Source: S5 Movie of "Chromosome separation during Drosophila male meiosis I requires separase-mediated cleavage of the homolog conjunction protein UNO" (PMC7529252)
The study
Drosophila males pair homologous chromosomes into bivalents without crossovers, using special conjunction proteins, including MNM. The authors study these proteins in spermatocytes by live imaging of cysts released from dissected testes.

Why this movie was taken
To follow MNM and chromosome behaviour together in one spermatocyte around the metaphase-to-anaphase transition of meiosis I, with no knock-down or conjunction mutant described. His2Av-mRFP (magenta) marks chromosomes. Two proteins are green: Cenp-A/Cid-EGFP at centromeres, and MNM-EGFP, expressed at a low basal level from an hsp83 transgene. Tracked centromeres carry added coloured dots: chr XY red (some look orange), chr 2 yellow, chr 3 blue, chr 4 green. The unlabelled green spot in the centre at the start is MNM-EGFP at the XY pairing site. Single panel; maximum projection of 32 planes 300 nm apart, about every 10 s. Printed clock (h:mm:ss) 0:03:01 to 0:08:01; zero is probably an arbitrary late-metaphase time point. Scale bar 3 µm.

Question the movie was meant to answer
How does the MNM-EGFP signal at the XY pairing site behave over time, relative to the positions and movements of the centromeres of each chromosome pair?

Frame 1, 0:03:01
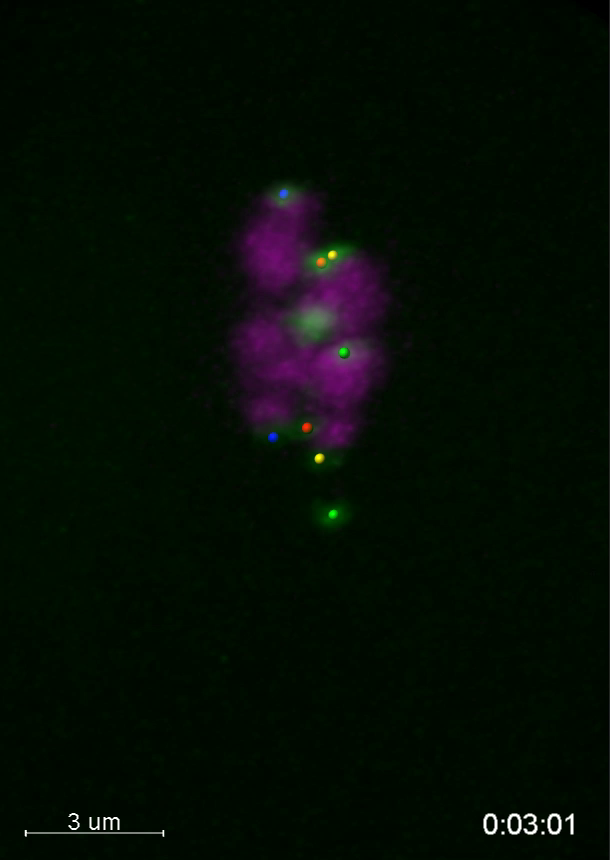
This spermatocyte is in meiosis I, with its four homolog pairs held as bivalents on the spindle and their centromeres under tension toward opposite poles. Drosophila males make no crossovers, so conjunction proteins such as MNM physically join the homologs. X and Y are linked at a site that other work places in the rDNA repeats (PMC9767379). Sister centromeres stay together and face one pole, so each bivalent should present two Cid-marked centromere units. Cohesion and homolog linkage together resist the pull of kinetochore microtubules, which are unlabelled here, and anaphase requires that linkage to be released. The movie asks when MNM leaves the XY site relative to centromere separation.

The state now fits late metaphase. His2Av shows compact, clustered chromosomes, and the XY, chromosome 2 and chromosome 3 centromeres lie at opposite ends of the mass, about 3.6, 4.4 and 5.3 µm apart in projection, as expected for bioriented bivalents under tension. MNM remains concentrated as a broad focus between the X and Y centromeres, so the conjunction site still holds its protein. Chromosome 4 is off-centre: one centromere lies within the mass and its partner beyond it toward a pole. This small bivalent is probably shifted poleward, though the frame cannot show whether its homologs are still joined.

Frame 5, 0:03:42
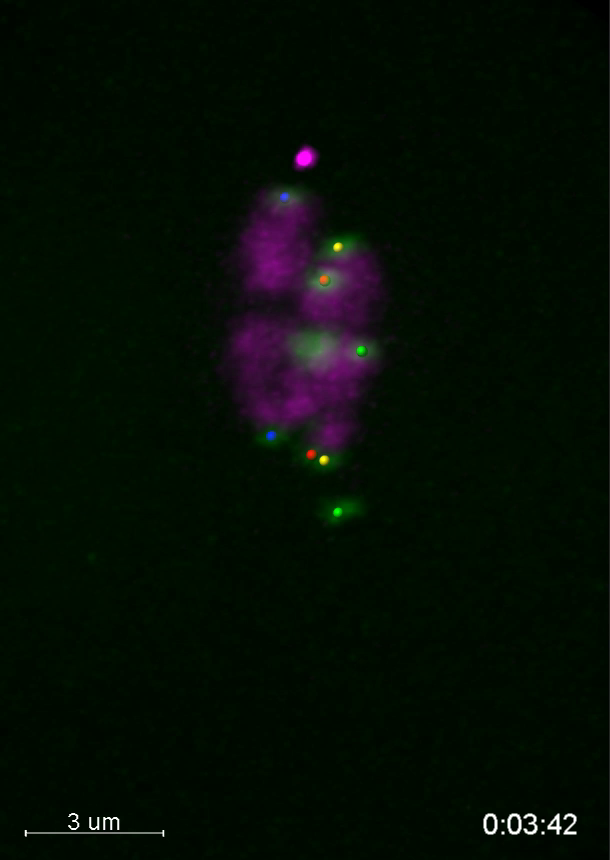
The four bivalents still behave as linked units under tension, so anaphase has not visibly begun. Chromosome 2, 3 and 4 centromere pairs end within about 0.2 µm of their starting spacing, with only small wavering between. The X–Y bivalent shifts as a whole toward the pole on chromosome 4's outlying side. Both sex-chromosome centromeres and the MNM focus move about 0.4–0.6 µm the same way, largely in the final 10 s, while X–Y spacing dips from 3.6 to about 3.4 µm and then recovers to 3.8. The pair therefore yields and re-stretches without coming apart. MNM stays with the bivalent and shows no clear loss, consistent with intact conjunction. The shift probably reflects changing kinetochore-microtubule forces at the two poles, although part of the last step is shared by all the bivalents.

Chromosome 4's outer centromere drifts inward by about 0.4 µm, then returns, fitting metaphase oscillation. A clearer His2Av gap now lies midway between the chromosome 3 centromeres; chromatin rearrangement may explain it, since their spacing is not increasing. The intense His2Av-channel spot beyond one end lacks Cid and appears in a single frame, so it is probably not a chromosome.

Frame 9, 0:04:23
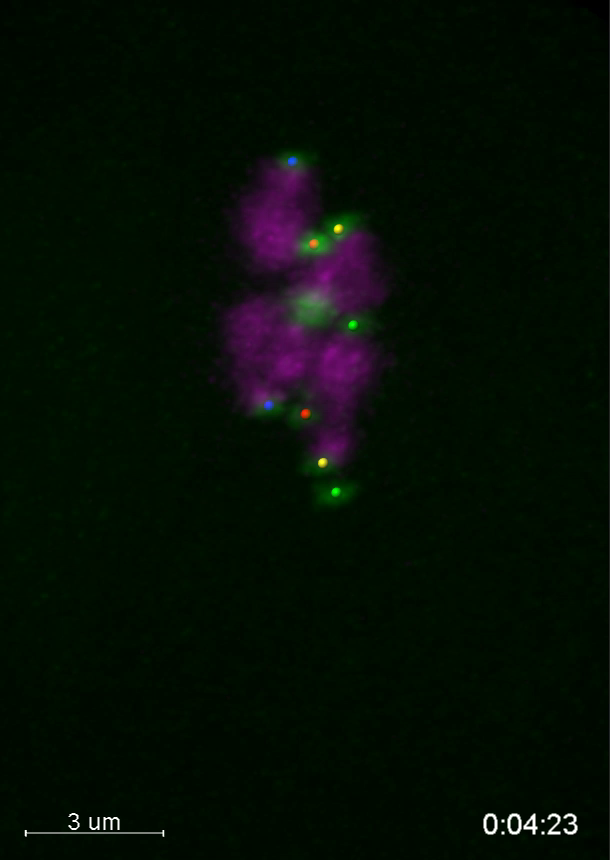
The bivalents still appear conjoined, and the X–Y bivalent reverses its earlier excursion, which supports metaphase oscillation rather than the start of segregation. Both sex-chromosome centromeres move 0.8–0.9 µm toward the pole opposite chromosome 4's outlying centromere. They do not move in step: X–Y spacing shrinks from about 3.8 to 3.3 µm by 0:04:13, then returns to 3.7 µm as the leading centromere jumps poleward in the last 10 s. The linked pair probably yields elastically as kinetochore-microtubule forces change. Some of the travel is shared, since chromosomes 3 and 4 move about 0.4–0.8 µm the same way, probably through spindle or cell drift.

MNM follows the X–Y pair, staying between its centromeres without clear loss, so the conjunction site remains occupied under this varying load. Chromosome 2 alone stretches, from about 4.7 to 5.1 µm, mostly by 0:04:03, then plateaus. This suggests greater tension, or a bivalent tilting into the projection plane, rather than continuing anaphase separation.

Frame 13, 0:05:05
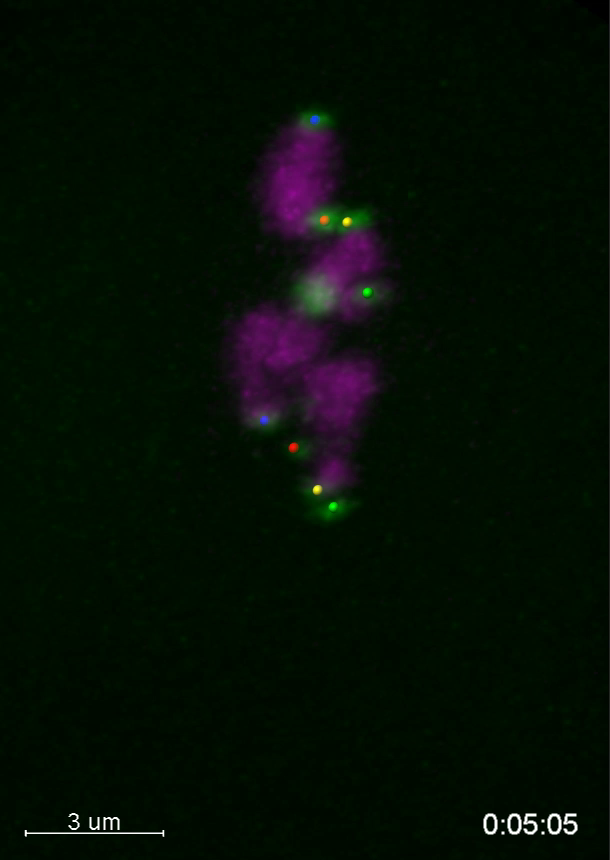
The spermatocyte has now entered early anaphase I: all four homolog pairs' centromeres move apart together, unlike the single-bivalent shifts seen earlier. Centromere spacing in projection rises for chromosome 3 (about 5.3 to 6.6 µm), chromosome 2 (5.1 to 5.9), chromosome 4 (3.7 to 4.7) and XY (3.7 to 5.0). Widening His2Av gaps between the two sets support real separation over a tilt of the spindle. Probably APC/C activation freed separase, so kinetochore microtubules now pull against failing linkages, as the synchrony suggests.

X and Y respond fastest, gaining about 1.2 µm in the first 20 s, then holding near 5 µm while the other pairs continue. A residual tether could explain this pause, but so could fluctuating kinetochore forces.

MNM still forms a clear focus with no loss of signal, so it has not left the XY site when the centromeres begin to separate. The focus lies closer to one sex-chromosome centromere (about 1.6 µm) than the other (about 3.4 µm), and most of the added distance is on the farther side. The X–Y centromeres can thus move apart while the MNM-bearing site stays compact. Chromatin stretching between that site and the farther centromere would allow this even if the link still holds.

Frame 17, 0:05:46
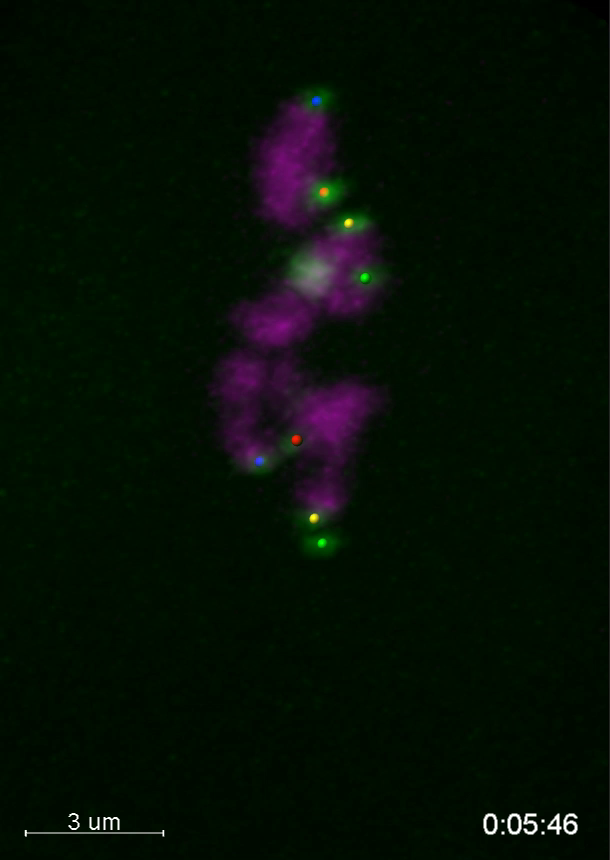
The autosomes keep separating in early anaphase I, while X and Y still behave as a coupled pair. Over about 40 s, centromere spacing in projection grows from 6.6 to 7.9 µm for chromosome 3, 4.7 to 5.8 for chromosome 4 and 5.8 to 6.4 for chromosome 2, but XY gains only about 0.4 µm, to 5.4. In the last 10 s, one sex-chromosome centromere retreats about 0.4 µm toward the equator and falls behind its chromosome 3 neighbour, while its partner and the MNM focus move the same way. This favours the residual X–Y tether suggested earlier, with one kinetochore dragging the other backward, though projection could contribute.

MNM persists at the XY site without clear loss, so it may still contribute to that link. A His2Av lobe beside the focus stays behind as chromosome 3 chromatin stretches poleward into a V, as expected for a metacentric pulled by its centromere. The lobe is probably sex-chromosome chromatin.

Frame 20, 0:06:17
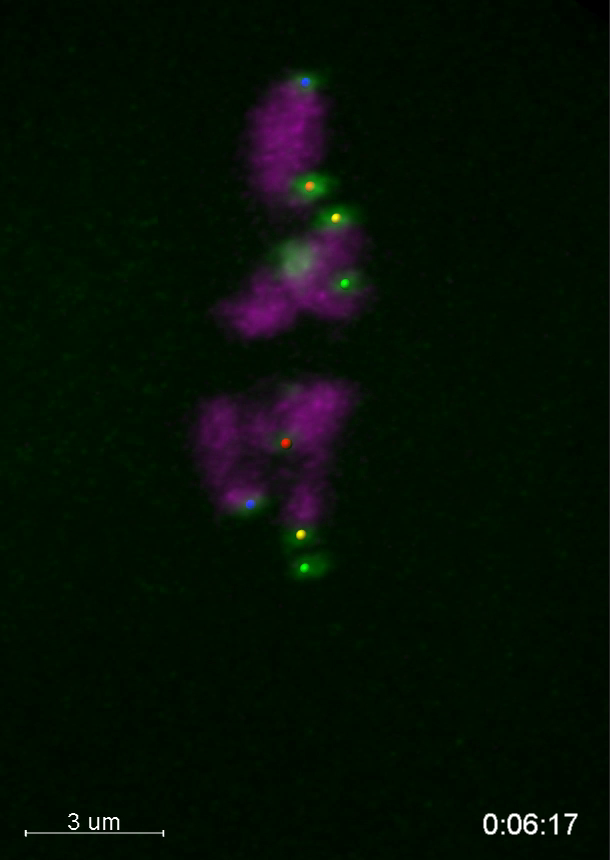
The two homolog sets have now come apart as chromatin masses. Chromosome 3 centromeres keep separating steadily, from 7.9 to 9.2 µm in 30 s, while chromosomes 2 and 4 gain only about 0.4–0.5 µm, mostly in the first 10 s. Between 0:05:56 and 0:06:07 the last His2Av contacts across the equator part, leaving a chromatin-free gap of roughly 0.7 µm.

X and Y still lag, wavering between 5.4 and 5.8 µm with little net gain. The clear gap does not by itself show that they are apart. The His2Av lobe next to the MNM focus could belong to either sex chromosome, and a thread too thin to detect could still run from it across the gap. Weakly pulled kinetochores remain the alternative to a tether.

The main MNM focus stays beside the lobe in one homolog set, about 1.7 µm from that set's sex-chromosome centromere, and its peak is slightly dimmer. A faint EGFP spot lies about 1.1 µm to the equatorial side of the opposite sex-chromosome centromere. It may be a small share of MNM on the partner's pairing-site chromatin, but its identity is unsure because Cid carries the same tag. MNM therefore persists at the XY site well after the autosomes have begun to part.

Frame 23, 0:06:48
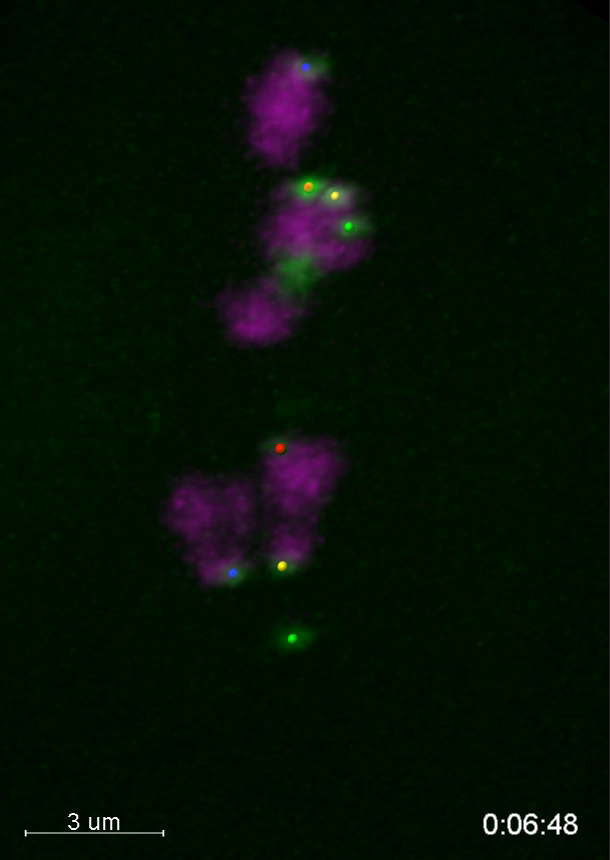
The autosomes are now moving fully through anaphase I, while X and Y stall, so sex-chromosome segregation is uncoupled from that of the other pairs. In 30 s, centromere spacing rises from 6.3 to 9.0 µm for chromosome 4, 6.9 to 8.1 for chromosome 2 and 9.2 to 11.1 for chromosome 3, with chromosomes 2 and 4 accelerating late. XY stays at 5.5–5.7 µm.

One sex-chromosome centromere now sits at the equatorial edge of its set because the autosomal chromatin has moved poleward past it. On the other side, a His2Av lobe, probably sex-chromosome chromatin, also stays near the equator. Both favour a residual tether, though weak or misdirected kinetochore pulling remains possible.

MNM persists between that lobe and the chromosome 2 and 4 chromatin. Its peak is lower and the focus more diffuse, but its total signal is little changed, so it is spreading more than leaving, as a pairing site under strain would. The faint EGFP spot near the opposite sex-chromosome centromere keeps pace with it, staying about 0.9 µm to its equatorial side with no His2Av detected there. It is probably a small MNM-bearing part of that chromosome drawn toward the equator.

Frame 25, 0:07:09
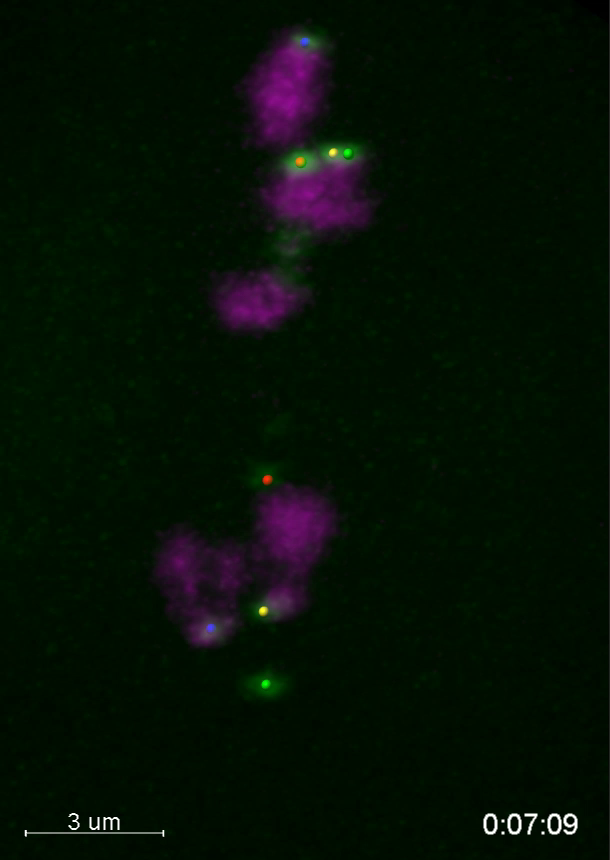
The sex chromosomes resume separating as MNM at the pairing site falls sharply. After the plateau, X–Y centromere spacing rises from about 5.7 to 6.3 to 7.0 µm in 21 s, still slower than chromosomes 2 and 3 (each about 1.8–2 µm gained) and 4 (about 2.7 µm). The autosomes are moving fast at the same time, so a stronger spindle pull and a weakening link could both be acting.

The compact MNM focus first elongates, then becomes faint strands spanning the widening gap between the trailing His2Av lobe and the set it trails. This suggests that pairing-site chromatin, probably rDNA, is being stretched. Stretching alone would spread the signal, but the total summed along the X–Y axis also halves, so MNM is probably being lost as well; steady Cid signals argue against bleaching.

In the opposite set, the sex-chromosome centromere now moves poleward but trails just outside the autosomal chromatin on the equatorial side, with the faint EGFP spot still about 1 µm beyond it. That arrangement supports a yielding tether, though misdirected kinetochore pulling could also hold this centromere back. Most MNM loss therefore follows anaphase onset, and its timing fits release of a late X–Y link without proving cause.

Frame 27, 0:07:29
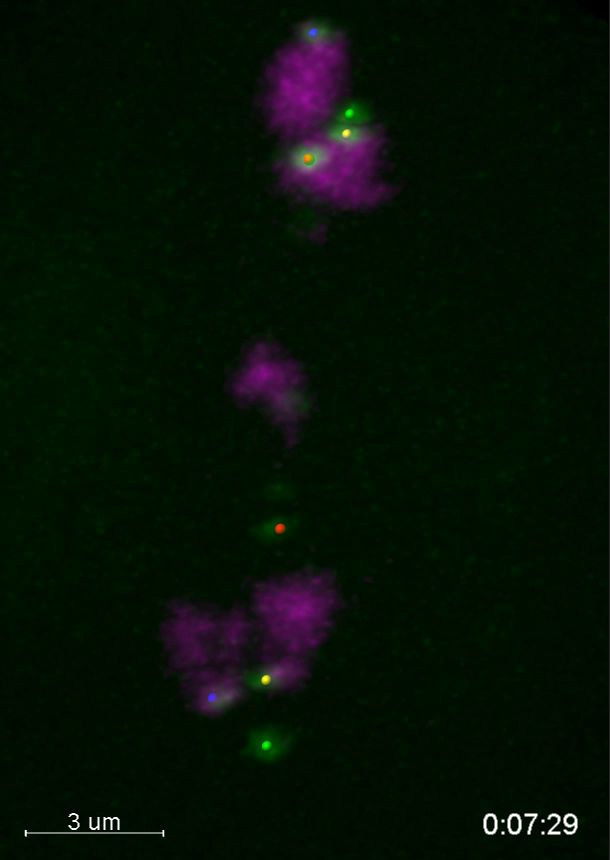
The last X–Y link now appears to give way. The trailing His2Av lobe, held near one set by MNM strands, pulls away from that set and reaches the equator on its way toward the other set's sex-chromosome centromere. It travels only about 0.5 µm in the first 10 s, matching that centromere, then about 1.2 µm in the next 10 s, so the lobe-to-centromere distance falls from about 3.9 to 3.2 µm. Such catching up fits elastic recoil of stretched chromatin after a tether fails, and the lobe's tail points toward its leading centromere. The lobe therefore probably belongs to this lagging sex chromosome, so X and Y had remained joined where MNM lay between the lobe and the set it trailed.

The MNM strands fade to near background, to roughly a sixth of the metaphase signal, with traces on the lobe and on a small fleck left by the opposite set. The faint EGFP spot near the lagging centromere lies on the line to the lobe, so it may mark a stretched part of the same chromosome. X–Y spacing reaches 8.0 µm, against 12–15 µm for the autosomes. MNM disappearance therefore coincides closely with physical release, though tearing and active removal remain indistinguishable.

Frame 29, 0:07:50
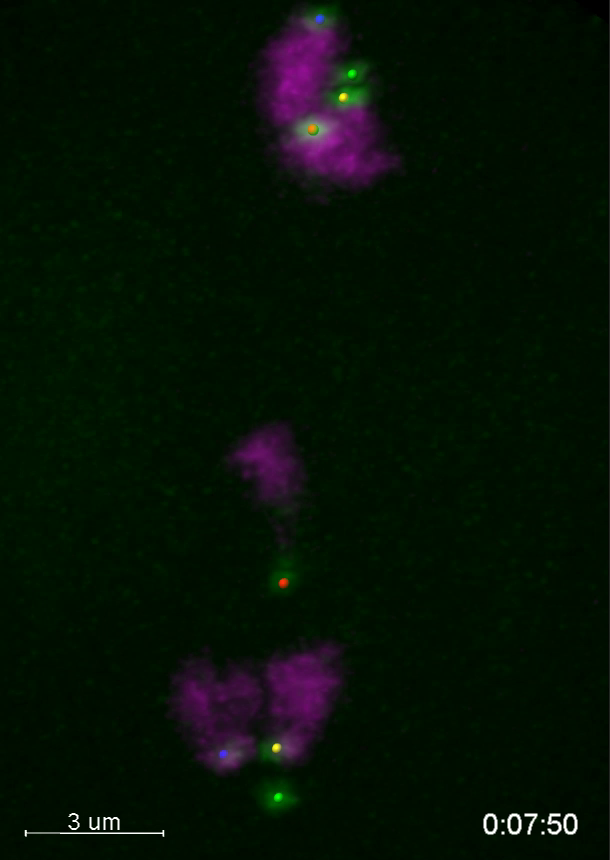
The sex chromosomes are now moving freely toward opposite poles, and the released chromatin is recoiling. X–Y centromere spacing grows from 8.0 to 9.9 µm in 21 s, at last keeping pace with the autosomes (gains of about 1.5–2.2 µm). On the lagging side, the His2Av lobe moves about 1.8 µm poleward against 1.2 µm for its centromere, so the distance between them shortens from about 3.2 to 2.6 µm. A thin His2Av thread now runs from the lobe toward that centromere, which strengthens the view that the lobe is its own chromosome arm. The faint EGFP spot that sat about 0.9 µm ahead of this centromere closes to within about 0.5 µm, as expected if the chromatin between them shortens too.

On the opposite side, the small fleck draws in and largely merges with its set, as if the partner's stretched chromatin also retracts. Recoil on both sides fits a snapped or released X–Y link.

MNM traces linger faintly on the lobe tail and fleck, then nearly reach background. The remaining bright EGFP foci track centromeres, so they are mainly Cid. The lagging centromere still trails its autosomes by over 3 µm, probably the legacy of late release.

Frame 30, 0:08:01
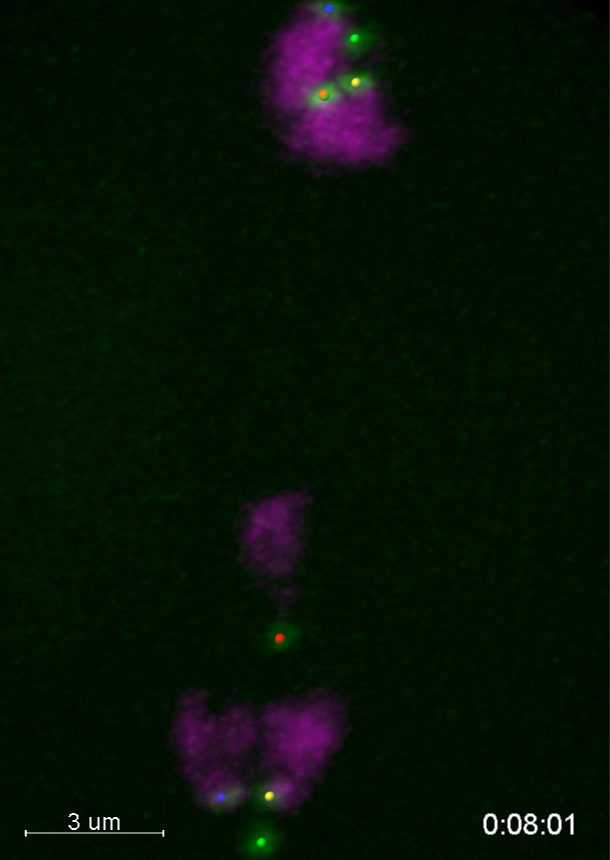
The sex chromosomes, now without a detectable link, are catching up with the autosomes. In 10 s X–Y centromere spacing grows by about 2 µm, from 9.9 to 11.9, slightly more than chromosome 4 (about 1.8), 2 (1.4) or 3 (1.2). Both sex-chromosome centromeres contribute, so the earlier lag probably came from a shared X–Y link rather than one weak kinetochore.

The trailing His2Av lobe moves about 1.5 µm poleward against 1.2 µm for its centromere, shortening the distance between them to about 2.4 µm. It also loses its ragged tail and becomes more compact, while the thin thread still joins it to the centromere, as expected for a recoiling arm. The partner's fleck is no longer distinct.

No MNM is detectable on the lobe or between the sets, while Cid persists at centromeres. Across the movie, MNM outlasts anaphase onset and disappears around final X–Y release; whether its loss causes that release remains unresolved.

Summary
In *Drosophila* male meiosis I, conjunction proteins such as MNM join homologs without crossovers, and this linkage resists kinetochore pulling until anaphase. From 0:03:01 to about 0:04:23 the four bivalents are under tension near the equator. X–Y centromeres stay roughly 3.3–3.8 µm apart, with MNM between them. Between 0:04:23 and 0:05:05 all centromere pairs begin separating. This fits separase activation, which other work shows releases conjunction by cleaving MNM's partner UNO (PMC9767379), though this movie does not show separase.

X–Y spacing then slows at 5–5.8 µm until 0:06:48, while the autosomes continue and, from about 0:06:38, accelerate; chromosome 3 reaches 11.1 µm. A residual X–Y tether best explains this, but weak or misdirected kinetochore pulling is possible. From 0:06:48 to 0:07:29 MNM stretches into strands and fades to traces, as X–Y separation resumes. A His2Av lobe then recoils toward the lagging sex-chromosome centromere. By 0:08:01 X–Y spacing is nearly 12 µm against 16–18 µm for autosomes, with one sex chromosome still trailing its set and no MNM detectable at the former pairing site.

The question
MNM stays concentrated between the X and Y centromeres in metaphase (0:03:01) and follows the bivalent's movements. It persists undiminished after all centromere pairs start separating (0:05:05). It then lies closer to one sex-chromosome centromere (0:06:17), beside a chromatin lobe that later proves to belong to the opposite one, so it marks a junction between X and Y rather than a share carried off by one of them. Its peak dims slightly by 0:06:17, but its total holds near the metaphase level until 0:06:48, about two minutes after anaphase onset. The total then halves by 0:07:09, falls to about a sixth by 0:07:29 and is undetectable at the site by 0:08:01. Most loss therefore follows anaphase onset and coincides with late X–Y separation.

The movie answers the question clearly for this cell's sequence, but only partly for mechanism. MNM shares its channel with Cid, the distances and intensities come from projections at display scaling, and causation is untested.

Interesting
1. X and Y stall while autosomes advance (0:05:05–0:06:48). Persistent conjunction could delay them, or extra transgenic MNM could strengthen the link. In earlier work, overexpressed MNM-EGFP was stretched at anaphase and X–Y separation lagged slightly (PMC6538143). In the paper's UNO-EGFP movie (S2), the XY focus also outlasts the start of chromatin separation and splits into two fading remnants, so late loss is not peculiar to this transgene. The lag is certain here; its cause is not. Compare cells without the transgene, and cut the X–Y gap by laser: a tether predicts immediate recoil.

2. The main MNM focus sits near one homolog set, yet the chromatin lobe beside it recoils toward the opposite centromere, joined to it by a thin His2Av thread (0:07:29–0:08:01). Stretched rDNA could yield asymmetrically. A faint EGFP spot stays about 1 µm ahead of that lagging centromere and draws in only after release, as if the chromatin beside it were under tension. I am moderately confident of the recoil; the rDNA link and the spot's identity are guesses. Mark X, Y and rDNA separately, and photoconvert MNM to distinguish spreading from loss.

3. Chromosome 4's centromeres are already about 3.5 µm apart and off-centre at 0:03:01, despite its small size. The bivalent may be highly stretched or already unlinked. Spacing is clear; linkage is uncertain. Label chromosome 4 DNA and test whether severing one kinetochore fiber moves both homologs.

